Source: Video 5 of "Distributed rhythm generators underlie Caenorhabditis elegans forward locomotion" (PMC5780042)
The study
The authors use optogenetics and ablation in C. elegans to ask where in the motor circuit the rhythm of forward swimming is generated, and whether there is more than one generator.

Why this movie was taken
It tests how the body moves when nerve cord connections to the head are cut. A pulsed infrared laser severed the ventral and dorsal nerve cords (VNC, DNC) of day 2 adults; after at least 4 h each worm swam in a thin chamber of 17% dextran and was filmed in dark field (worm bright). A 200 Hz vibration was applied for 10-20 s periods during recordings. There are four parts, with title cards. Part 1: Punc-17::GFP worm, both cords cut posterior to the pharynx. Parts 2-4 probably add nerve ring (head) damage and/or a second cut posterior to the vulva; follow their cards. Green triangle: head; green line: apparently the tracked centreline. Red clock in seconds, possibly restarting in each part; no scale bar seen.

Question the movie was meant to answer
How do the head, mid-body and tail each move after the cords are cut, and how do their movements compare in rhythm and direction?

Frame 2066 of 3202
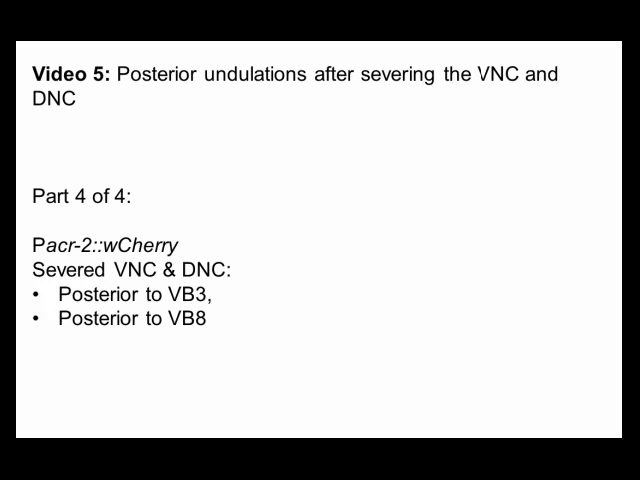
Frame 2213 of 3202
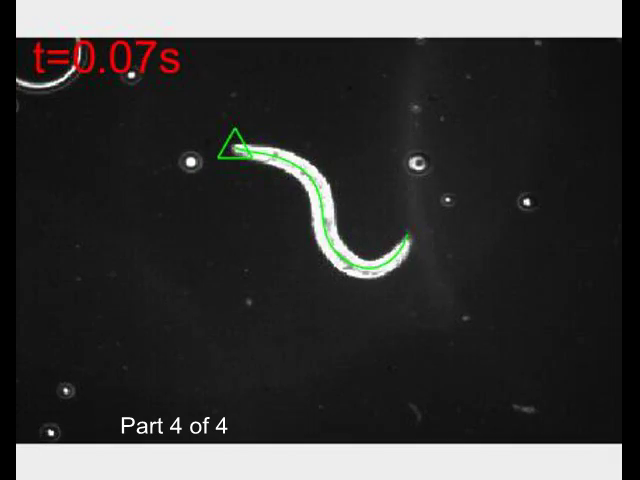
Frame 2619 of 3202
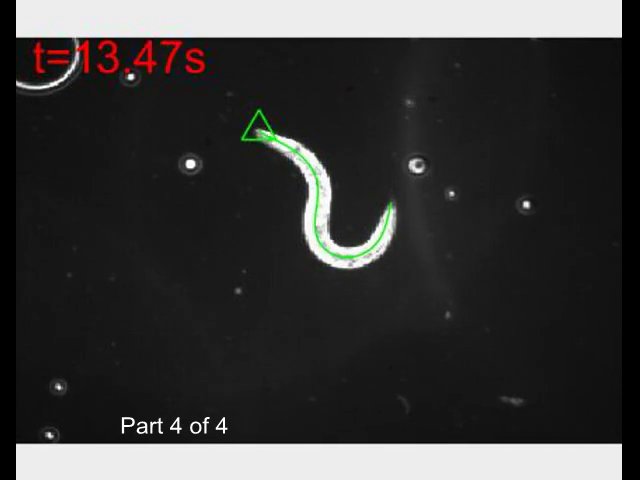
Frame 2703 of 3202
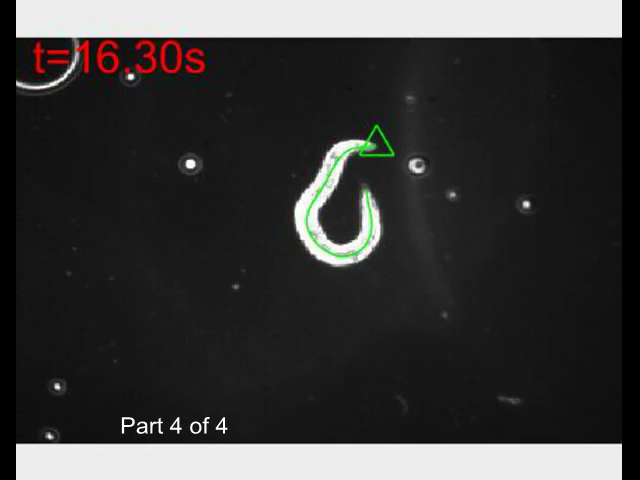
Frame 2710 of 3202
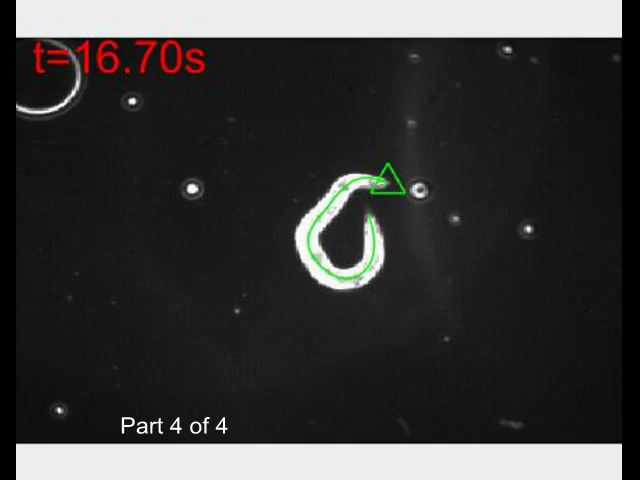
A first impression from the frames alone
One slow bend creeps across both cord cuts in about 4 s. Seen: a head flip at about 6.3 s becomes a single broad bend, forming a C by 8.47 s and reaching the tail by about 10 s, leaving the rear deeply curled by 11.47 s. This is roughly four times slower than the waves in worms 1 and 2. Established: B neurons are reported to respond to bending of the adjacent anterior body. Inference: this may be the speed of stretch or mechanical coupling without cord signalling, slowed at each wound. Incomplete cuts, or a slow local response that merely followed in sequence, remain possible.

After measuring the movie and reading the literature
The "creeping bend" is a stepped, segment-by-segment sequence
In one worm whose nerve cords were cut in two places, what looked like one slow bend creeping from head to tail was a fast front-half bend joining an existing mid-body bend, a pause of about two seconds during which the tail bent the opposite way, and then a separate tail bend.

Untested first. A two-cut worm without B neurons, marked vibration times and an uncut worm making one turn would be needed to settle cause; no movie supplies the first two, and I did not track the third. One test came out against my reading: over the whole record, bending of the neck predicts bending of the tail 3.8 s later (r 0.45, null 95% 0.34).

The order is real in this one event: head first, tail last, between about 6 and 10.6 s. The single moving bend is not. The front third flips almost together, at 6.2-6.5 s, with no visible delay near the first cut, whose position I infer from Fig 7F. The middle was already bent that way, and coordinates 60 and 65 never change sign in 33 s. The C shape is therefore a new neck bend joined to an old mid-body bend, which then deepens. The worm stays nearly still for about a second, and the tail then bends the opposite way at 8.7-9.5 s. Only afterwards does a same-sided bend run along the tail. Half the "4 s" is one jump, 2.1 s between coordinates 60 and 65.

In worm 4, 0 of 5 neck sign changes reversed the middle, and 2 of 5 were followed by a matching tail change about 4 s later. Without the 6-11 s event the 4 s correlation falls to 0.08, so it mostly restates that event. The same test finds strong neck-to-middle coupling in the one-cut control of video 6 (r 0.83) and in worm 2 (r 0.68).

Some coupling remains likely. The middle deepened after the 6.3 s flip and relaxed at 19-21 s when the neck bent the other way; short-window neck-to-middle correlation is weak but above its null; neck-to-tail at 1.4 s exceeds its null after the event is removed, and middle-to-tail at 3.2 s does before 18 s. With five slow neck changes, these cannot be told from coincidence.

The best account (about 0.6, inferred, for this worm) is the paper's own: segments beyond a cut move largely on their own, and here their bends matched in side. A stretch relay to the tail is about 0.2. Slow fronts are not unique to worm 4; worm 2 has some at 0.21-0.58 L/s.

Fig 6D evidently plots this recording with the same landmarks, and the paper reports slow head and separate tail undulation. Only the timing breakdown is added. Several two-cut worms at full frame rate, with and without B neurons in the middle, would decide whether neck bends reinforce the middle more often than chance.

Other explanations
1. Local stretch (proprioceptive) or other coupling across the wounds, delayed at the second. FOR: head-to-tail order; middle deepens within about 1 s of the flip; pause at 60-65, near the inferred second cut; the 3.8 s neck-tail correlation; 2 of 5 neck changes followed by a matching tail change. AGAINST: tail first bends the wrong way; 3 of 5 not followed; 0 of 5 reverse the middle; 4 s correlation gone without the event; no delay at the first cut. About 0.2 for relay to the tail; about 0.4 for some neck-middle coupling (not exclusive with the best account).

2. Whole-body curl or turn, perhaps vibration-evoked. FOR: the curl lasts to about 20 s; cut worms lacking B neurons coil on vibration; the one-cut control also makes deep loops early in its record. AGAINST: this worm has B neurons; stimulus times are unmarked and could not be recovered. Those loops form within fractions of a second. About 0.12.

3. Passive spread. AGAINST: the still second and the tail's wrong-way swing. About 0.03.

4. Incomplete cut. Fig 6D shows gaps in both cords; only clearly severed animals were analysed. Unlabelled fibres could survive. About 0.05.

5. Tracking artefact: visible in raw frames and in the published map. Below 0.01.

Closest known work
Nearest, opened: PMC5780042 (source). Fig 6D plots this trial; Fig 3D shows slow head bends stopping at a paralysed middle. Left as new: only the timing breakdown of one event (pause at 60-65, tail swinging the opposite way first).

PMC7930185 (opened in passages): same laser method; cutting the ventral cord makes front and rear convulsions independent. Same principle, different behaviour and mutant.

Wen et al. 2012: not opened; my guessed id was not in the collection and searches did not return it. As summarised in the source, B neurons bend a region in the direction of the region in front; precedent for rival 1.

PMC5030097 (abstract only): coiled turns as body wave plus head-curvature pulse, intact worms. PMC8560089 (abstract only): asymmetric bending and unbending, intact worms.

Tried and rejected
First head-triangle detector mis-locked; replaced in a check. First particle window missed; redone in a check: a stage shift at about 16.5 s, no usable vibration record. Front speeds in worms 1-3 are partly aliased at 5 Hz (negative or absurd values).
The a check cross-correlation had no null and only lags to 1.5 s; replaced by checks with circular-shift nulls. These nulls are small and overlapping, with several windows and no multiple-test correction.
My first draft said later head reversals were 0 of 2; all neck sign changes counted give 0 of 5. It also said the tail changed sign about 5 times in the first 5 s; the count at coordinate 90 is 9 by 5.1 s.
Video 6 coiled frames break the centreline. Videos 3 and 4 were opened but not tracked, so the uncut single-turn comparison was not made.

